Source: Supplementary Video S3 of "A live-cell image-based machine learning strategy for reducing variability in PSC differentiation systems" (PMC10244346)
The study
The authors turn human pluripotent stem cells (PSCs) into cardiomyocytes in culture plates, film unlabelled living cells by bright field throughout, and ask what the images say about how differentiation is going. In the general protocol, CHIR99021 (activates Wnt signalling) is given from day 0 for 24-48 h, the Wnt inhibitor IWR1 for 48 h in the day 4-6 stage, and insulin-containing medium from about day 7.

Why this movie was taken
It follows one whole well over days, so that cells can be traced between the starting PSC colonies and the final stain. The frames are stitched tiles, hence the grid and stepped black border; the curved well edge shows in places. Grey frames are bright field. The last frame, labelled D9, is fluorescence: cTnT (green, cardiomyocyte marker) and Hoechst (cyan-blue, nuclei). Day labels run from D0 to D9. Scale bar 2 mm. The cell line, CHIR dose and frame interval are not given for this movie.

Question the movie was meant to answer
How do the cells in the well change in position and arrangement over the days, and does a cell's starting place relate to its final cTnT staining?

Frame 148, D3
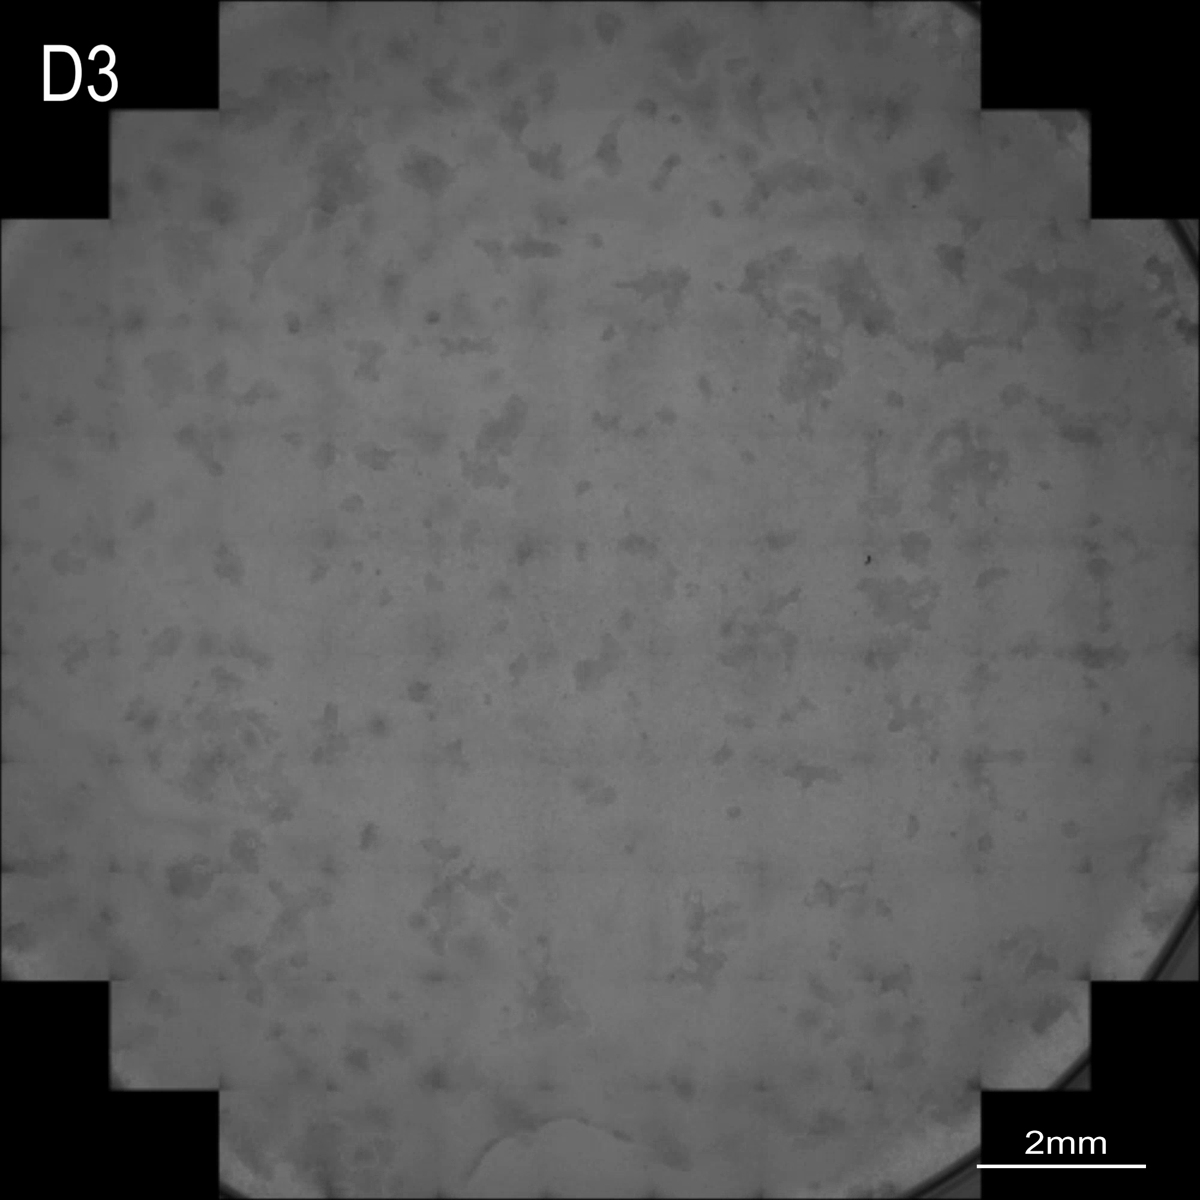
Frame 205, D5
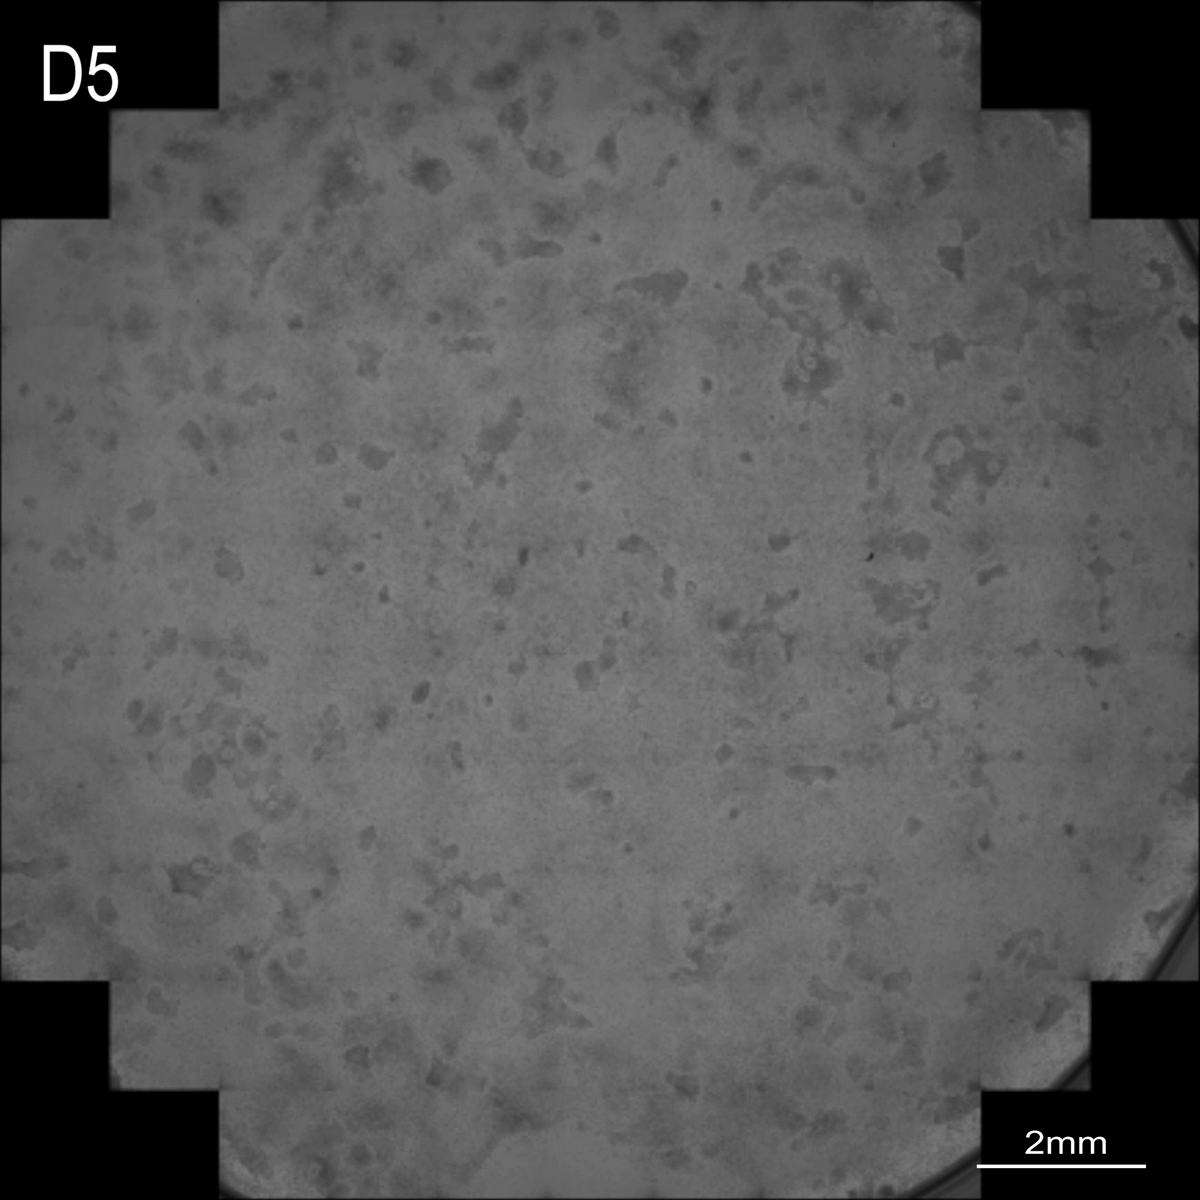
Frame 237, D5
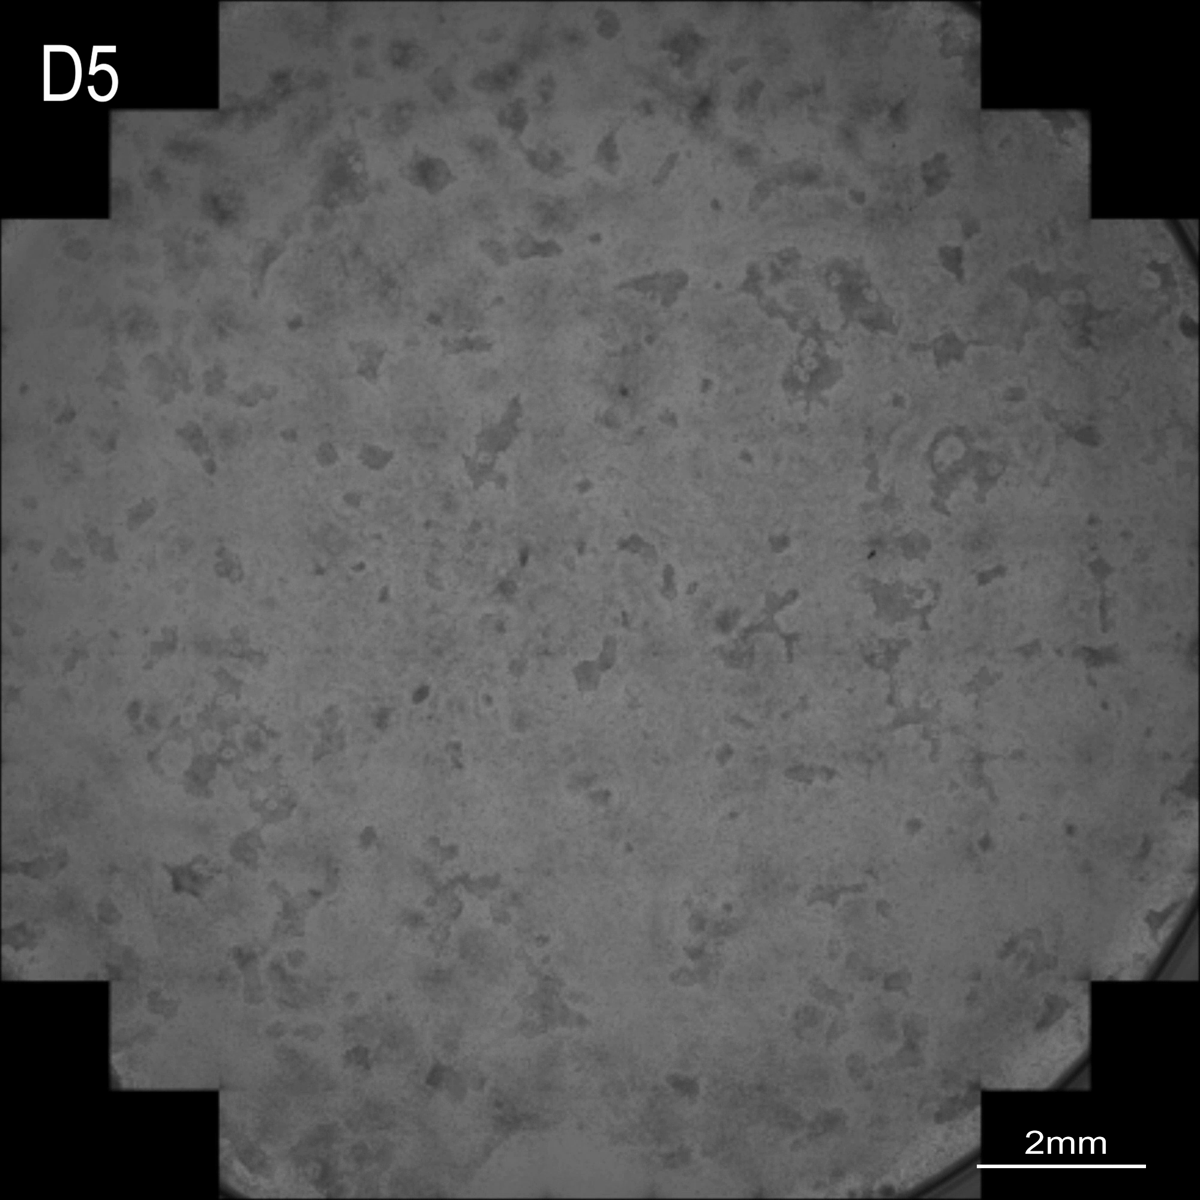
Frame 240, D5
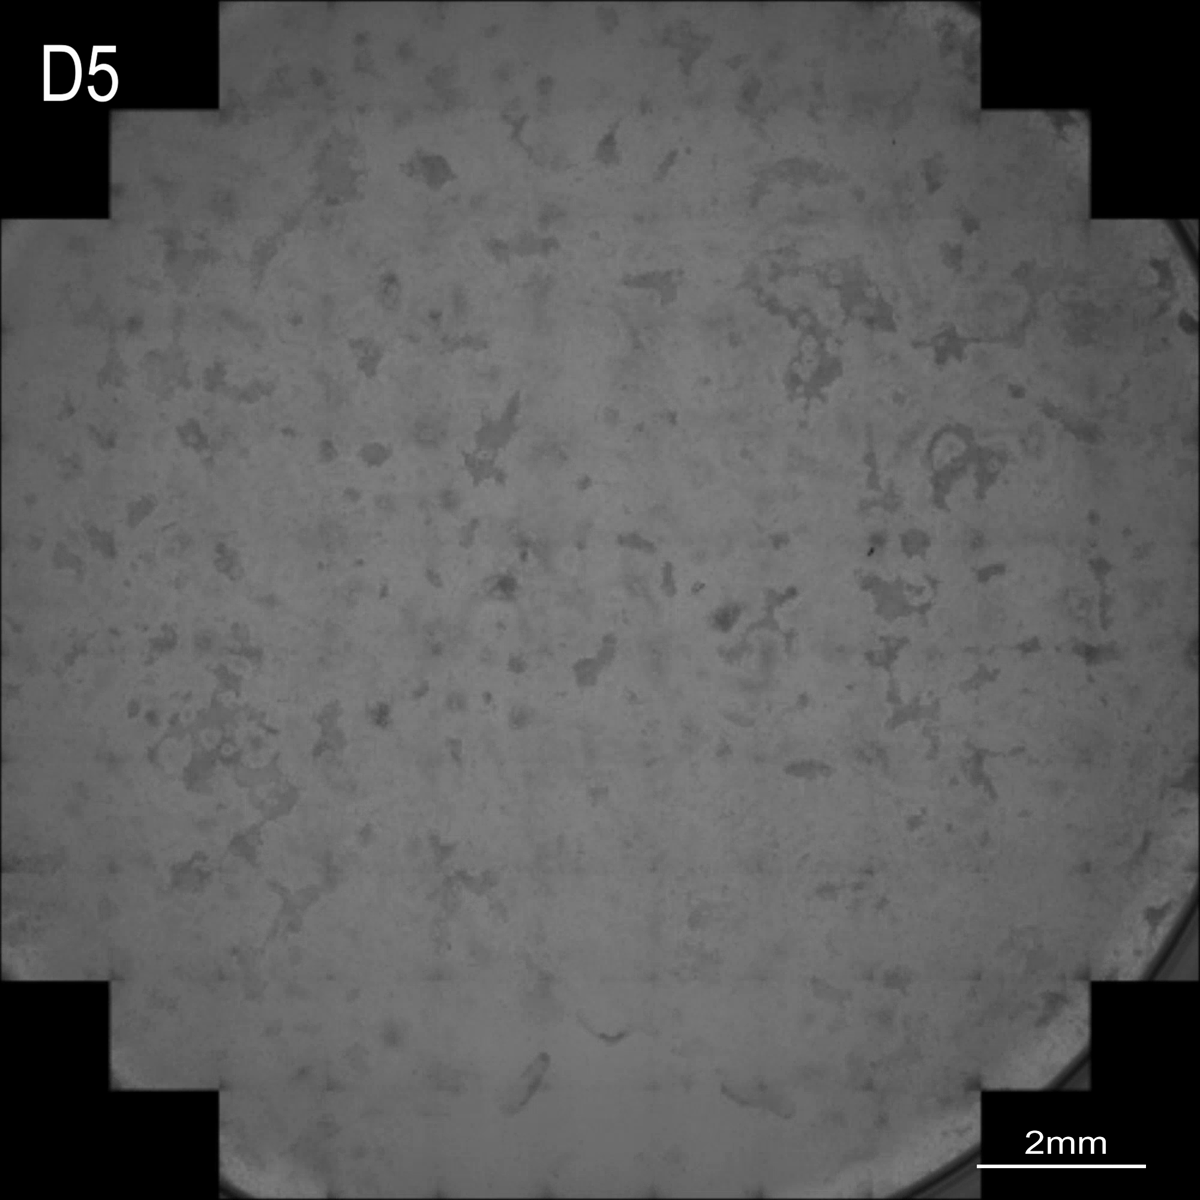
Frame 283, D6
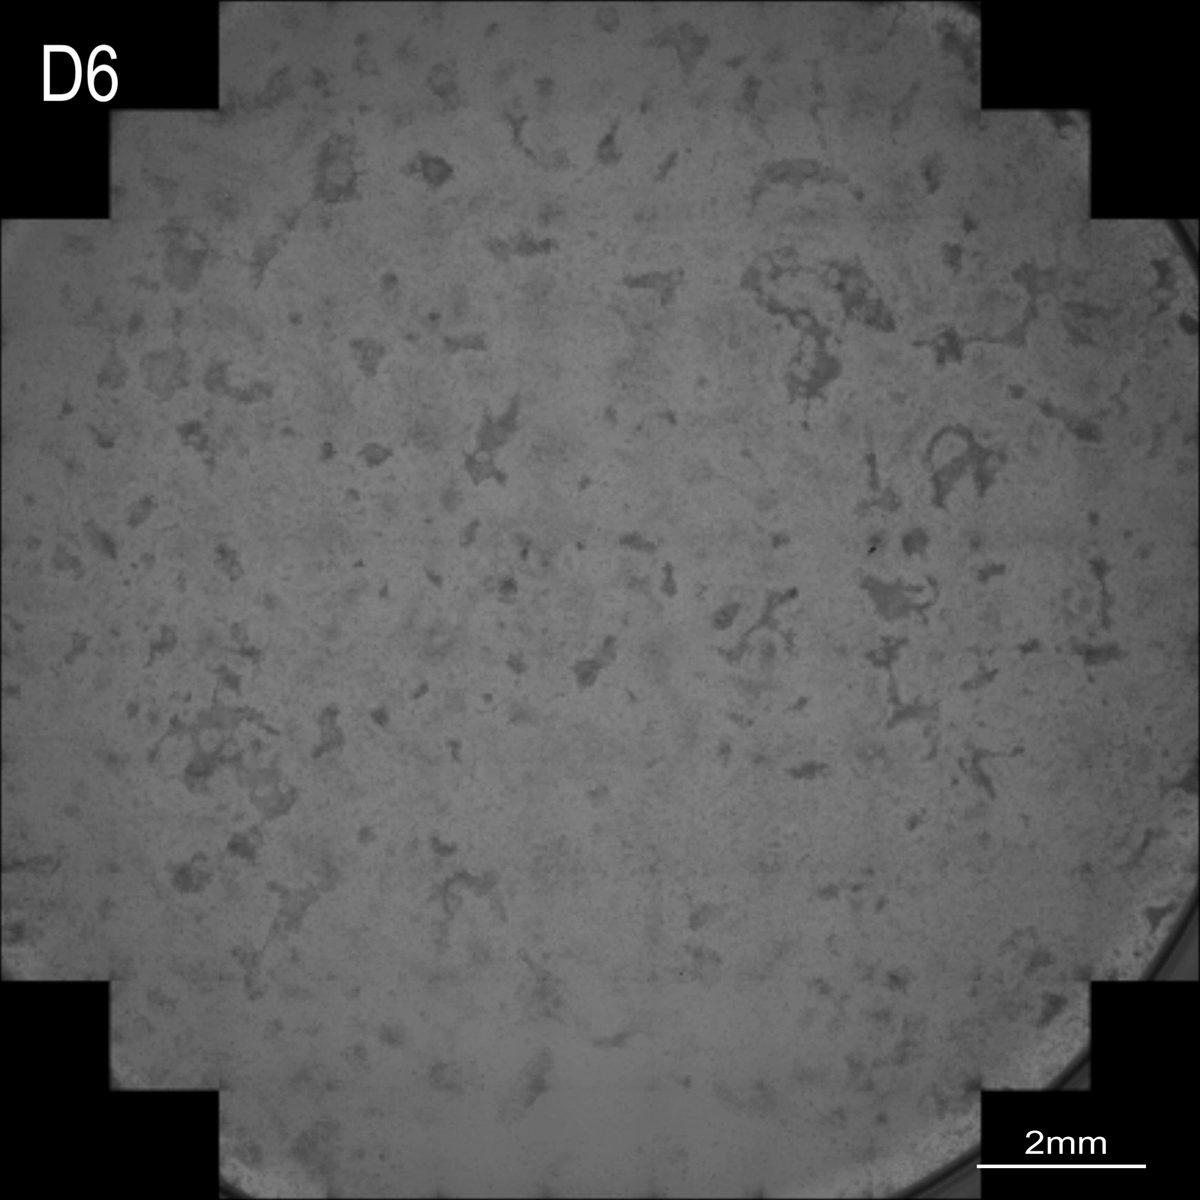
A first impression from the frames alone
The D3-D6 dark patches may be holes left where colony tissue detached, not aggregates. Seen: crumbly clumps clear in one step at frame 148 and leave flat patches with even interiors and crisp, angular edges. The sheet around them then grows granular while the interiors stay smooth. Over days the patches narrow into concave, thin-armed figures, some enclosing rounded islands. Inference: this is also what bare windows closed by convex cell fronts would look like, with leftover cell islands inside. Crowded colony interiors could have rounded up and shed at D2-D3, opening floor just where cTnT is later scarce. My notes favoured aggregates because bare floor was paler at D1, but focus or a thicker surrounding layer could reverse the contrast. The two readings give opposite stories for colony interiors: overcrowding or loss.

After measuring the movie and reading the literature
Dark day-3-to-6 patches look heaped, not holes
The dark patches that sharpen in the dish between days 3 and 6 look like heaped-up cells rather than holes: all 122 measured were darker than the surrounding sheet, where known bare floor had been brighter, and on day 9 about two thirds of the places tested held more nuclear stain than their surroundings.

The decisive test, nuclei inside the patches at day 4-5, cannot be run on this material. What follows is indirect and concerns one well.

The reader asked whether the flat dark patches of days 3-6 are holes left by shed colony tissue. The shapes are real: angular figures with thin arms and ringed pale islands, sharpened by an abrupt step at frame 148. They lie mostly on former colony ground; 9% of their area falls on day-1 bare windows, against 21% by chance. The hole reading is not supported.

History: the patches do not open at frame 148. Two thirds of the area dark at 150 was dark at 147, and contrast deepens steadily from frame 92 to 236.

Brightness: about 99% of 93 known bare windows were brighter than the sheet at day 1, and 98% stayed so across the image step at frame 72. All 122 measured patches were darker at frame 236. Patch contrast weakens greatly at frames 240 and 284, so optics matter, but its median never reverses. No known bare floor was followed beyond day 2, and there is no focus series, so a reversal is made unlikely, not excluded.

Later nuclei: after registration to day 9, cTnT-negative pixels hold more Hoechst than the local ring in 60 of 92 patches, 65% against 39% for shifted outlines (range 28-49%). Former bare windows do so in 15 of 53. Against this, 32 of 92 patches show no excess, the day-6 outlines show it less (45 of 85), and the branched figure is barely above average. Stain came three to four days later, so a gap filled meanwhile is possible for single figures.

Texture is mixed: three of five named figures are smoother than the sheet, as the reader saw, but none approaches known bare floor.

Closer views, by eye, one example each: in Video S1 a colony contracts into dark clumps of cells between days 1 and 3 while open floor stays pale; in S2 a dark mass with arms shows cell texture. The cTnT-positive cords at day 9 in this well have concave arms too, so outline does not diagnose a gap.

The best account, inferred, is thick tissue heaped on colony ground. Its fate is less clear: 64 of 98 patches were almost free of cTnT, only slightly more than chance, and 8 of 98 were mostly cTnT-positive. The paper reports that colony centres tend to fail and pictures dark Hoechst-rich, cTnT-poor clumps without following these patches. Detachment at days 3-5 is known at high CHIR, so the idea was reasonable.

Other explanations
Holes left by detached tissue: about 8% as the general explanation. FOR: crisp concave edges, pale rims, smoother interiors in 3 of 5 named figures, 32 of 92 patches without later Hoechst excess. AGAINST: 122 of 122 have the wrong brightness sign; gradual darkening before the step; interiors less smooth than known bare floor. A gap later filled by heaped cells is not excluded for single figures.
Contrast reversal by focus: about 3%, and it is what the hole reading needs. Windows kept their sign through one step (f72) and the patch median through f148, f240 and f284, but no focus series exists and no known bare floor was followed beyond D2, so this is only an indirect test.
Early cardiac progenitors: a minority. Patches more than half cTnT-positive at D9: 8 of 98 (8%; shifts 10%). Patches under 5% cTnT-positive: 64 of 98 (65%; shifts 53%, 43-63%), so any cTnT deficit is slight and is not significant when pooled (12.4%, shifts 10.6-18.9%).
Stitching shade: about 2% for the whole pattern; some faint dark area follows the tile grid, the named figures do not.

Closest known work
PMC10244346 (opened), nearest: same movie; reports that centres fail and edges succeed, and pictures dark, Hoechst-rich, cTnT-poor clumps at D10. Left over here: only that the D3-D6 patches of this well sit on colony ground and, as a group, overlap later Hoechst-rich ground; a detail, not a new finding.
PMC7064240 (opened): large amounts of cell death and detachment at days 3-5 in high (9 uM) Chiron. Same: system and timing of the reader's idea. Differs: no patch outlines or link to later staining; the CHIR dose of this movie is unknown.
PMC13270429 (opened): whole-well phase-contrast prediction of D12 cardiomyocyte purity. Differs: passages found do not discuss such patches.

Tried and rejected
Fine texture as a test of bare floor: works at D1 windows, mixed in patches, so not decisive. 'Vanished clump' sites at 148 are less often dark at 236 (7.7% against 13.2% base), but sites dark at 150 were excluded by construction, so not independent. cTnT deficit: not significant pooled, slight per patch. The f300-398 dark masks show more Hoechst (51.9-61.7) but are closer to the stain in time and say less about D3-D6. A check failed on a missing module; a check gave no output and was redone as a check. Total dark area is threshold-dependent and was not used to claim shrinkage.

